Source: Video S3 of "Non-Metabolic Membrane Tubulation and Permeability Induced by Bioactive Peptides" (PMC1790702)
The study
The authors compare how six basic peptides of different size, charge and amphipathicity act on membranes, using artificial lipid vesicles and cultured cells.

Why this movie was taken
It belongs to the microscopy of giant unilamellar vesicles (GUVs), cell-free lipid vesicles 10 to 100 µm across, made by electroformation from egg phosphatidylcholine and phosphatidylglycerol (9/1). The peptide here is penetratin (pAntp), a 16-residue cell-penetrating peptide with 7 positive charges. In the general protocol, 2.5 µl of 50 µM peptide is added close to the electrodes in 2 ml of low-salt buffer at 25°C. The view is a single grey transmitted-light panel, apparently phase contrast as in the paper's figure of pAntp-treated GUVs; there is no fluorescent marker. The clock at bottom right runs from 17:26:32.758 to 17:28:15.633, about 103 s over 113 frames (about 0.9 s per frame on average). The moment of peptide addition is not marked, and there is no scale bar.

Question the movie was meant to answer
Do the shape of giant vesicles and their relation to neighbouring vesicles change in the presence of penetratin, and if so how and where?

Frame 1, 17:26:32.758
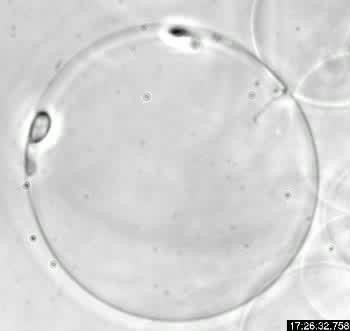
A single lipid bilayer encloses this giant vesicle, with no proteins, cytoskeleton or energy supply, so its shape depends on membrane area relative to enclosed volume, tension, bending stiffness and attachments to its surroundings. About one lipid in ten is phosphatidylglycerol, which makes the surface negative. Neighbouring vesicles should therefore repel one another, especially in low salt, where charges are poorly screened. Penetratin, with seven positive charges, is expected to bind these headgroups. In later work with the same lipid mixture it bridged facing membranes, aggregated vesicles and formed tubes, probably by favouring negative curvature (PMC2276244). The experiment asks which of these effects appear.

At present the large vesicle is nearly spherical, and its smooth outline without visible undulation suggests a fairly taut membrane. Several neighbours crowd one side, touching or overlapping it in projection, but no broad flattened contact is clear. Dense bodies on the opposite flank and at the top are probably lipid aggregates or small attached vesicles, a possible reserve of membrane. A fine thread runs inward from a dark spot near one neighbour and is probably a membrane tubule, though it could lie above or below the interior.

This is probably not an untreated baseline. The study's other penetratin movie has the same fixed specks on the optics and a clock ending at 17:24:51, and it already shows a tube, so peptide had probably been added before this view began. The thread still cannot be credited to penetratin, because charged vesicles made by electroformation can form inward tubes without any peptide when deflated (PMC6081385).

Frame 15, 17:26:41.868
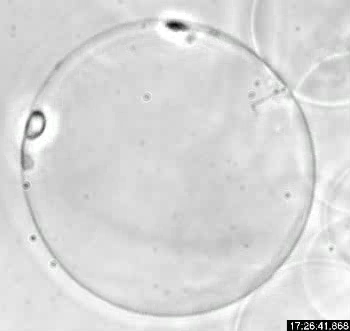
The giant vesicle is sliding away from its crowded side without measurably changing size. It shifts by about 2% of its diameter toward the upper-left flank while the neighbours beside the thread, and the clearest ones farther along, stay put, so this is not simple stage drift. Flow or a weak push from the cluster is more likely than penetratin-driven adhesion, which should draw the vesicles together. The wall just above the pointed neighbour does begin to straighten slightly, but no broad contact has formed.

The dense bodies at the top and flank travel with the membrane, supporting their attachment. The flank body gradually shortens and rounds, its interior clearing. Its lipid may be relaxing or passing into the main bilayer, but refocusing or rotation could look similar.

The thread pivots around its base, its free end swinging toward the top and ending in a slight hook. That suits a flexible, one-end-anchored tubule moved by thermal motion or flow, without showing net growth. Some small specks at the flank do not move with the vesicle, so they are not attached membrane.

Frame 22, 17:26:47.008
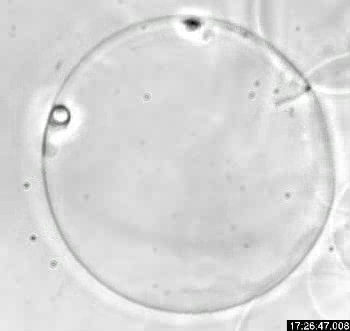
The giant vesicle has reversed and is now being carried back toward its neighbours, and its wall begins to flatten where it meets them. It barely moves until about 17:26:44, then shifts by some 7% of its diameter in under three seconds, unchanged in size. The neighbours move the same way but less, so the overlap grows. Beside the pointed neighbour the wall straightens and its single line starts to split into a band, as a contact seen slightly from the side would. The reversal argues against a sustained push from the cluster. Flow may carry the vesicle, but adhesive pulling is now equally possible.

The thread travels with the vesicle and shortens only slightly in projection, its base now clearly at the membrane where the pointed neighbour meets it, which supports a tethered tubule. At this junction a dark body appears from about 17:26:46, perhaps lipid gathering there. A nearby spot that the thread had crossed stays fixed and is not membrane, and the apparent end hook separates from the thread as an independent object.

The flank body rounds into a compact ring and draws slightly nearer the top body. Rotation out of plane or sliding in the fluid bilayer could do this. Lipid uptake remains unproven, since the vesicle shows no measurable growth.

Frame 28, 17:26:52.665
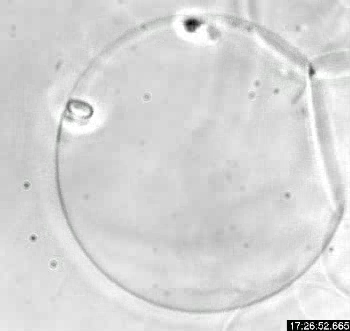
The giant vesicle is now sticking to its neighbours: its rounded side has become two flat contacts that meet at a sharp corner, where the pointed neighbour joins. The upper contact was already straightening at the start, and the longer lower one spreads over about 2.5 s before growing more slowly. Until about 17:26:50 the vesicle advances by a further 6–7% of its diameter, but the corner advances less, so the wall is truly pressed in by about 3% of the diameter. The free wall stays equally sharp throughout, so refocusing does not explain this. After that the vesicle moves back by 2–3% of its diameter together with the corner, and both contacts persist. I now favour adhesion over flow alone, although flow may have brought the membranes together.

Penetratin probably neutralises the negative lipids or bridges facing bilayers, but an untreated comparison is needed. Flattening a sphere at constant volume requires extra membrane area, from hidden undulations, reserves or slight stretching. The flank body changes from a ring to an inward-leaning oval but does not vanish, so it is not a demonstrated source.

The corner body darkens, perhaps as lipid gathers there. The thread pivots toward the lower contact with its tip about equally far from the corner, so it shows no clear retraction.

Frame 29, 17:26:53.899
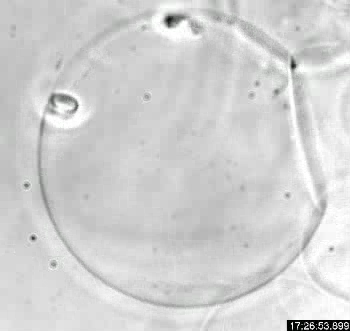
The adhered vesicles now move as one unit. The giant vesicle shifts by about 6% of its diameter, and the corner, both flat contacts and the adjoining neighbours follow by nearly as much. This is expected of a bonded cluster, but a stage movement would look the same, so it does not test bond strength. The specks that stay fixed across the field are probably on the optics, so they cannot reveal whether the surrounding fluid moved.

The contacts keep their sharp corner and lengthen by no more than about 3%, close to reading error, while the vesicle's diameter is almost unchanged. One second is too short to tell a pause, with adhesion energy balanced by membrane tension, from continued slow spreading.

The thread keeps its anchor near the corner and roughly its length but bends into a gentle arc, as a flexible tubule would. The apparent bead near its tip is a stationary speck it now overlaps, not new lipid. The top body elongates, perhaps by rotating or deforming, while the flank body remains an oval, so neither shows lipid transfer.

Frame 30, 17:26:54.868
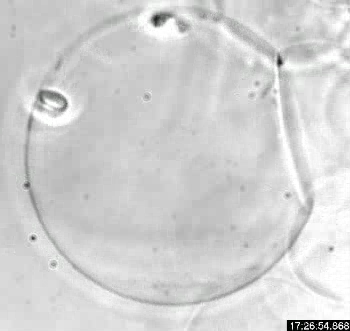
The adhered cluster keeps drifting as one unit and its adhesion neither visibly spreads nor peels back. The giant vesicle moves about another 5% of its diameter toward its free side, and the corner body, both flat contacts and the adjoining neighbours follow by almost the same amount. At 17:26:41 a slide in this direction left the neighbours near the thread behind, so the common motion fits a bond formed since then, although stage movement is still not excluded. The longer contact holds its length within reading error and the corner stays sharp, so the adhesion withstands the motion, but this short interval cannot show whether it has reached a balance with membrane tension. With diameter also nearly steady, nothing indicates a large further demand for membrane area.

The thread now shows only as a short, straighter streak beside the longer contact. Its part nearest the corner has faded, probably by leaving focus or being lost in the contact's bright fringe, so detachment or retraction cannot be claimed. The flank body's clear centre narrows to a slit, which could be flattening or rotation, without evident loss of lipid.

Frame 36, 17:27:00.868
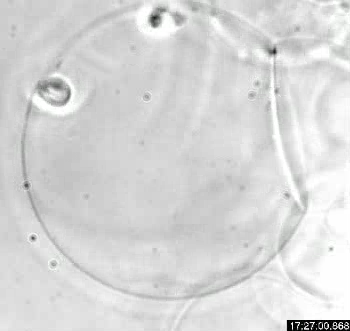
The longer adhesive contact is spreading: the corner and its far end move apart by about 8% of the contact's length, at a fairly steady rate over these six seconds, while the vesicle's diameter changes by no more than about 2%. More bilayer is probably being captured as adhesion energy pays for the extra tension, with penetratin perhaps helping by neutralising or bridging the negative membranes. The free wall is losing some contrast, so a slowly moving focal plane could contribute to the apparent growth. The contact bows slightly into the giant vesicle, suggesting higher pressure in the neighbour.

After about 17:26:58.5 the cluster drifts further toward its free side, still joined. The upper contact opens into a lens-shaped overlap, and the lower neighbour also overlaps more. Rolling or focus change could explain this, so I would not call it unbinding.

The thread swings into the longer contact and can no longer be followed; its fate is unclear. The flank body rounds, fills centrally and shifts toward the top body, compatible with rotation or sliding in the fluid bilayer, not demonstrated lipid loss.

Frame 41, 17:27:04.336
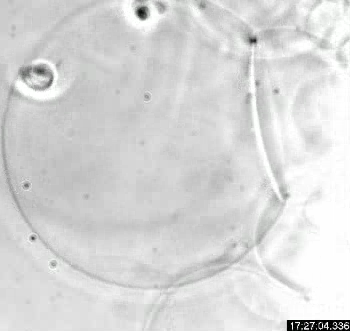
The longer adhesive contact now spreads more slowly, and the joined vesicles move as one mechanical unit. From the corner to its far end the contact lengthens by only about 2%, close to reading error, and its bow into the giant vesicle is unchanged. Adhesion energy and membrane tension may be approaching balance, and the pressure difference I inferred between the two vesicles persists.

The cluster hardly moves until about 17:27:03, then shifts by roughly 8% of the giant vesicle's diameter toward its free side. The corner, the far membrane and the flank body move almost equally, so the contacts show no stretching or peeling, though stage movement remains possible. The lens-shaped overlap at the upper contact persists, and the lower neighbour's overlap becomes more distinct, perhaps because of tilt or focus.

Both dense bodies keep their places on the membrane within reading error. They neither disappear nor clearly shrink, so lipid uptake still lacks support. The thread has not reappeared.

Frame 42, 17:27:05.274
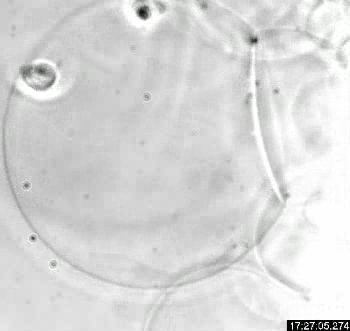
The bonded vesicles are essentially at rest, and the drift seen just before has stopped. In this second the giant vesicle's free side and flank body edge back toward the neighbours by only about half a percent of the vesicle's diameter. The corner moves even less, a difference too small to read as compression of the vesicle.

The longer contact keeps its length, its sharp ends and its bow into the giant vesicle. The lens-shaped overlap and the lower neighbour's overlap also persist. This supports the view that adhesion energy and membrane tension are close to balance, although one second is too short to rule out the slow spreading seen earlier.

The flank body stays a rounded oval with a dark lobe at the membrane, and the top body is unchanged, so neither is visibly giving up lipid. Nothing here shows rupture, fusion or a new contact, and the frames do not show whether penetratin is still binding.

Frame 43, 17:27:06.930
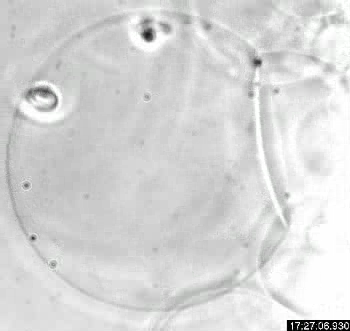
The adhered vesicles move together again as one rigid unit, and I see no clear advance or failure of adhesion. The giant vesicle's free wall, corner body, both dense bodies and neighbours all shift by nearly the same 7–8% of its diameter, mostly parallel to the longer contact. Because even neighbours beyond the contacts keep pace, stage movement or bulk flow now explains this better than forces between membranes.

The longer contact is at most about 2% longer, close to reading error, and still bows into the giant vesicle, so the inferred pressure difference persists and any further spreading is slow.

The flank body changes internally: its dark lobe at the membrane becomes indistinct and its centre clears to an oblique slit within a ring. It is probably a small, hollow lipid body that tilted or deformed, though refocusing could contribute. It remains a similar size, so lipid transfer is not shown.

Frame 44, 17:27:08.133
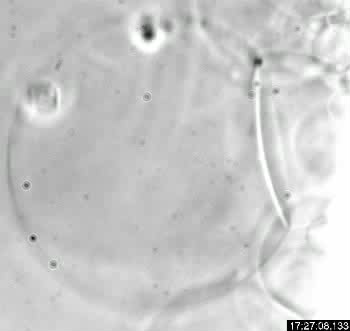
The bonded vesicles hold their arrangement, with adhesion neither gaining nor losing ground. The longer contact keeps its length to within about 1%, its sharp ends and its bow into the giant vesicle, so nothing indicates either rapid spreading or peeling. The corner body stays in place, and the lower neighbour's overlap persists.

The giant vesicle's free outline pales, and the flank body loses its ring and slit and becomes a coarse, diffuse patch. The whole field dims by about 7% in the same step and loses fine detail, directly after a fast shift, so this is probably a momentary failure of the image, perhaps with a change of focal height, rather than dispersal of lipid. Contents leaking through a porated membrane could also lower the outline's contrast, but the interior keeps the same brightness relative to the surrounding medium, which gives no sign of leakage.

The flank body's halo remains a similar size, so its uptake is not demonstrated.

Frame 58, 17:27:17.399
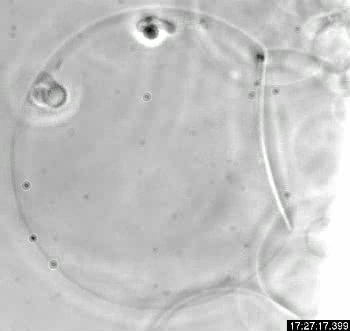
The giant vesicle is gaining adhesive contact, slowly and without rupture. The longer contact lengthens by roughly 5% from 17:27:10 onward, slowing toward the end, with diameter nearly constant. The flank body was sharp again within a second, so its diffuse look was only momentary. The free outline, however, stays at little more than half the contrast it had at 17:27:05 and pales a little more, which fits a lasting shift of focal height and means that focus may contribute to the apparent lengthening. The interior stays about 5% darker than the surroundings, so there is no sign of leakage.

Below this contact, the giant vesicle's wall had crossed the lower neighbour as a separate line. That line fades gradually until one curved boundary remains, bulging into the giant vesicle. The two membranes may have zipped together there, perhaps with penetratin reducing repulsion or bridging them, though tilt or the focal shift could equally hide the line.

The flank body now resolves into a ring beside smaller compartments, joined to the membrane by a dark wedge. It is therefore probably a cluster of nested or folded bilayers that is turning or rearranging. It does not shrink, so it is not shown to supply the extra contact area.

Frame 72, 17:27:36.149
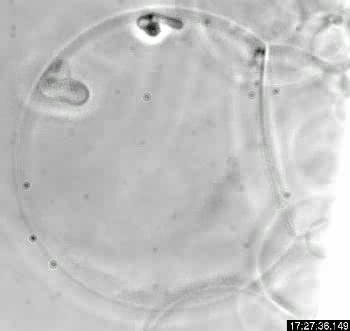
The membrane body on the giant vesicle's flank is opening up and extending into the interior. Until about 17:27:21.8 its ring slowly loses the partition facing its neighbouring compartment; by 17:27:28 one bean-shaped outline encloses both, and it then lengthens further. The compartments may have joined or a folded bilayer may have opened, though tilt and refocusing could mimic this. The top body also extends a lobe along the membrane and reveals a loop. Because the flank body grows outward rather than shrinking, it still gives no sign of feeding lipid into the contacts.

The vesicles remain joined at the corner, without rupture. The longer contact gains another 4% or so by 17:27:25, so adhesion is probably still spreading slowly. Its bright fringe then fades from the corner downward, leaving two faint lines, so the contact has probably tilted or left focus; partial separation is possible, and its lower end becomes too unclear to measure. A line crosses the lower neighbour again, so the zipping I suggested there is not supported. Penetratin's part remains untested.

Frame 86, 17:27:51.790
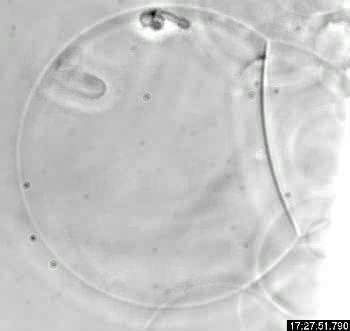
The two adhered vesicles now share one smooth, sharply bounded contact, bowed into the giant vesicle, and the bond has held. Its two faint lines resolve into a single dark line, clearly by about 17:27:43, after which the remaining fringe thins. The giant vesicle's free outline sharpens too, so refocusing explains much of this and weakens my suggestion of partial separation, though final zipping, perhaps with penetratin bridging the bilayers, is possible. The contact reaches a vertex beyond the lower neighbour's crossing edge. That vertex was already faintly visible and barely moves, so the greater apparent length is not new spreading. The giant vesicle's wall crosses the lower neighbour as a separate arc, so there they probably overlap at different heights.

The flank body's rounded tip advances inward by about 5% of the vesicle's diameter as its base fades, compatible with elongation or tilting. The top body's lobe narrows into a neck with a bulbous end, and a short curved thread emerges beside the corner, possibly the earlier tubule. None demonstrates lipid transfer.

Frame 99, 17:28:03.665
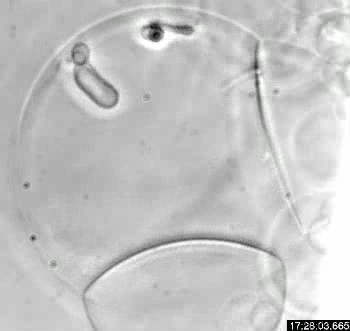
The giant vesicle is now seen to share a broad curved contact with the lower neighbour, bordered by sharp membrane junctions and bulging into the giant vesicle, probably because pressure is higher in the neighbour. Most of this appears by 17:27:55.5, just as the flank body sharpens and the giant vesicle's free wall begins to fade, so refocusing onto another height explains the sudden change best. The earlier overlap therefore did not mean that these vesicles were unattached. The contact then widens more slowly, by roughly 20% by the end, as the line crossing the neighbour fades; adhesion may be spreading, perhaps with penetratin bridging the bilayers, but a moving focal plane could also do this.

The flank body resolves into a smooth, elongated vesicle touching a smaller round one, which weakens my suggestion that its compartments had joined. The elongated vesicle turns more steeply away from the wall and lengthens only slightly. The thread by the corner reappears longer and straighter, probably a tubule coming into focus rather than growing.

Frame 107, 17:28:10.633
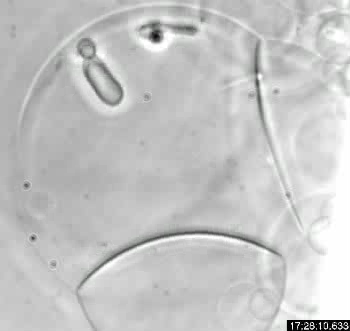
The giant vesicle and its lower neighbour are probably still gaining adhesive contact, steadily and without rupture or fusion. The straight-line distance between their junctions grows by about 5% over seven seconds, because the ends move apart. The contact's crest advances into the giant vesicle by about 2% of its diameter, more than the small upward shift of the free wall, so drift alone cannot explain it. The deeper bow suggests that the neighbour still has the higher pressure. Penetratin may help by neutralising or bridging the membranes, although a focal plane approaching the contact's widest section could also do this. The longer contact keeps its length, so spreading is not general.

The elongated flank vesicle turns steeper at nearly constant length, still linked to the smaller round one. Both move slightly away from the wall, suggesting a flexible tether. The top body's ring flattens and lines up with its lobe as a rod above a dense bead, by rearrangement or rotation. The thread's base shifts slightly along the contact, without clear growth. None visibly supplies lipid.

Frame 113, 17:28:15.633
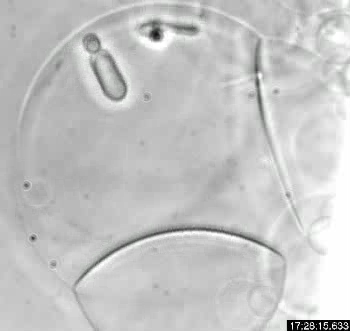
The giant vesicle and its lower neighbour are still gaining adhesive contact, but at about half the earlier rate. Their junctions separate by only about another 2% in five seconds, close to reading error. The contact's crest advances by about 1% of the giant vesicle's diameter. Adhesion energy is probably still capturing bilayer as it approaches balance with tension, although a shifting focal plane remains possible. The longer contact changes only within reading error.

The linked flank vesicles slide along the wall toward the top body by 2–3% of the giant vesicle's diameter, while the elongated one turns by roughly 10° at nearly constant length. A faint ring lower on the flank moves the same way around, but the top body and corner barely move. Local fluid flow or a tether sliding in the fluid bilayer fits better than rolling of the whole vesicle.

The movie ends with the vesicles joined, without visible rupture or fusion. It supports adhesion, but cannot by itself attribute it to penetratin.

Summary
Giant vesicles have no proteins or energy supply, so membrane area, tension, pressure and adhesion set their shape. At 17:26:32 the large vesicle is nearly spherical, crowded by neighbours but without a clear flat contact. From about 17:26:46 it moves into them, and by 17:26:52 its wall has flattened into two contacts meeting at a sharp corner, which persist when it moves back; adhesion best explains this. The longer contact then lengthens gradually, by about 30% until 17:27:25 and fastest before 17:27:01, as if adhesion energy were approaching balance with tension, although the focal height also drifts in this period. From about 17:27:55 a broad curved contact with the lower neighbour becomes visible, abruptly through refocusing, then widens ever more slowly until 17:28:15, probably by further spreading. The vesicles remain joined without visible rupture or fusion. Meanwhile the flank body changes from a compact ring to a bean-shaped outline (17:27:36), then resolves as an elongated vesicle linked to a small round one. A thin thread, probably a tubule, is present from the first frame. In other experiments on this lipid mixture, penetratin bridged membranes and formed tubes (PMC2276244), so it could promote the adhesion seen here.

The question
The movie answers partly. The giant vesicle's shape and its relation to its neighbours do change: rounded walls become flattened or curved shared contacts with sharp junctions, localised where vesicles meet. Compare 17:26:32 with 17:26:53 and 17:27:05 for the first contacts, and 17:28:15 for the lower one. The first flattening is the firmest evidence, because the free wall stays equally sharp while it happens. The free wall stays smoothly rounded, while attached lipid bodies reorganise (17:27:36, 17:28:15). This supports adhesion in penetratin's presence. It cannot show that penetratin causes it, because addition is unmarked, there is no untreated control, and drift and refocusing complicate timing. The first frame is probably not a baseline: the study's other penetratin movie, with the same fixed specks and an earlier clock (17:23:13 to 17:24:51), already shows a tube. The thread in the first frame still cannot be called peptide-induced, since charged electroformed vesicles can form inward tubes without peptide when deflated (PMC6081385).

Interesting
1. Shared contacts bow into the giant vesicle (17:27:05, 17:28:15). Neighbours may have higher internal pressure, as the smaller partner does in paired soap bubbles. I am moderately sure of the bow, less of its cause. Micropipette tension measurements and confocal reconstruction, with osmolarity varied, could test it.

2. The flank body ends as a smooth elongated vesicle linked to a round one, apparently inside the giant vesicle. Its compartments may be unfolding or inflating, or excess membrane may be budding inward, perhaps by peptide-induced negative curvature, as tubes do in the study's other peptide movies. Confidence is low, since rotation and focus also contribute. Labelled lipid with z-stacks, and dye outside to test whether its lumen connects to the exterior, would help, with and without penetratin.

3. The contacts persist without visible fusion, although they keep spreading for many seconds. Bilayers may be bridged yet remain separate, but hemifusion would be invisible here. Confidence is moderate for the absence of full fusion. Lipid-mixing and content-mixing dyes, fluorescent penetratin, and varied salt or phosphatidylglycerol content could distinguish these states.

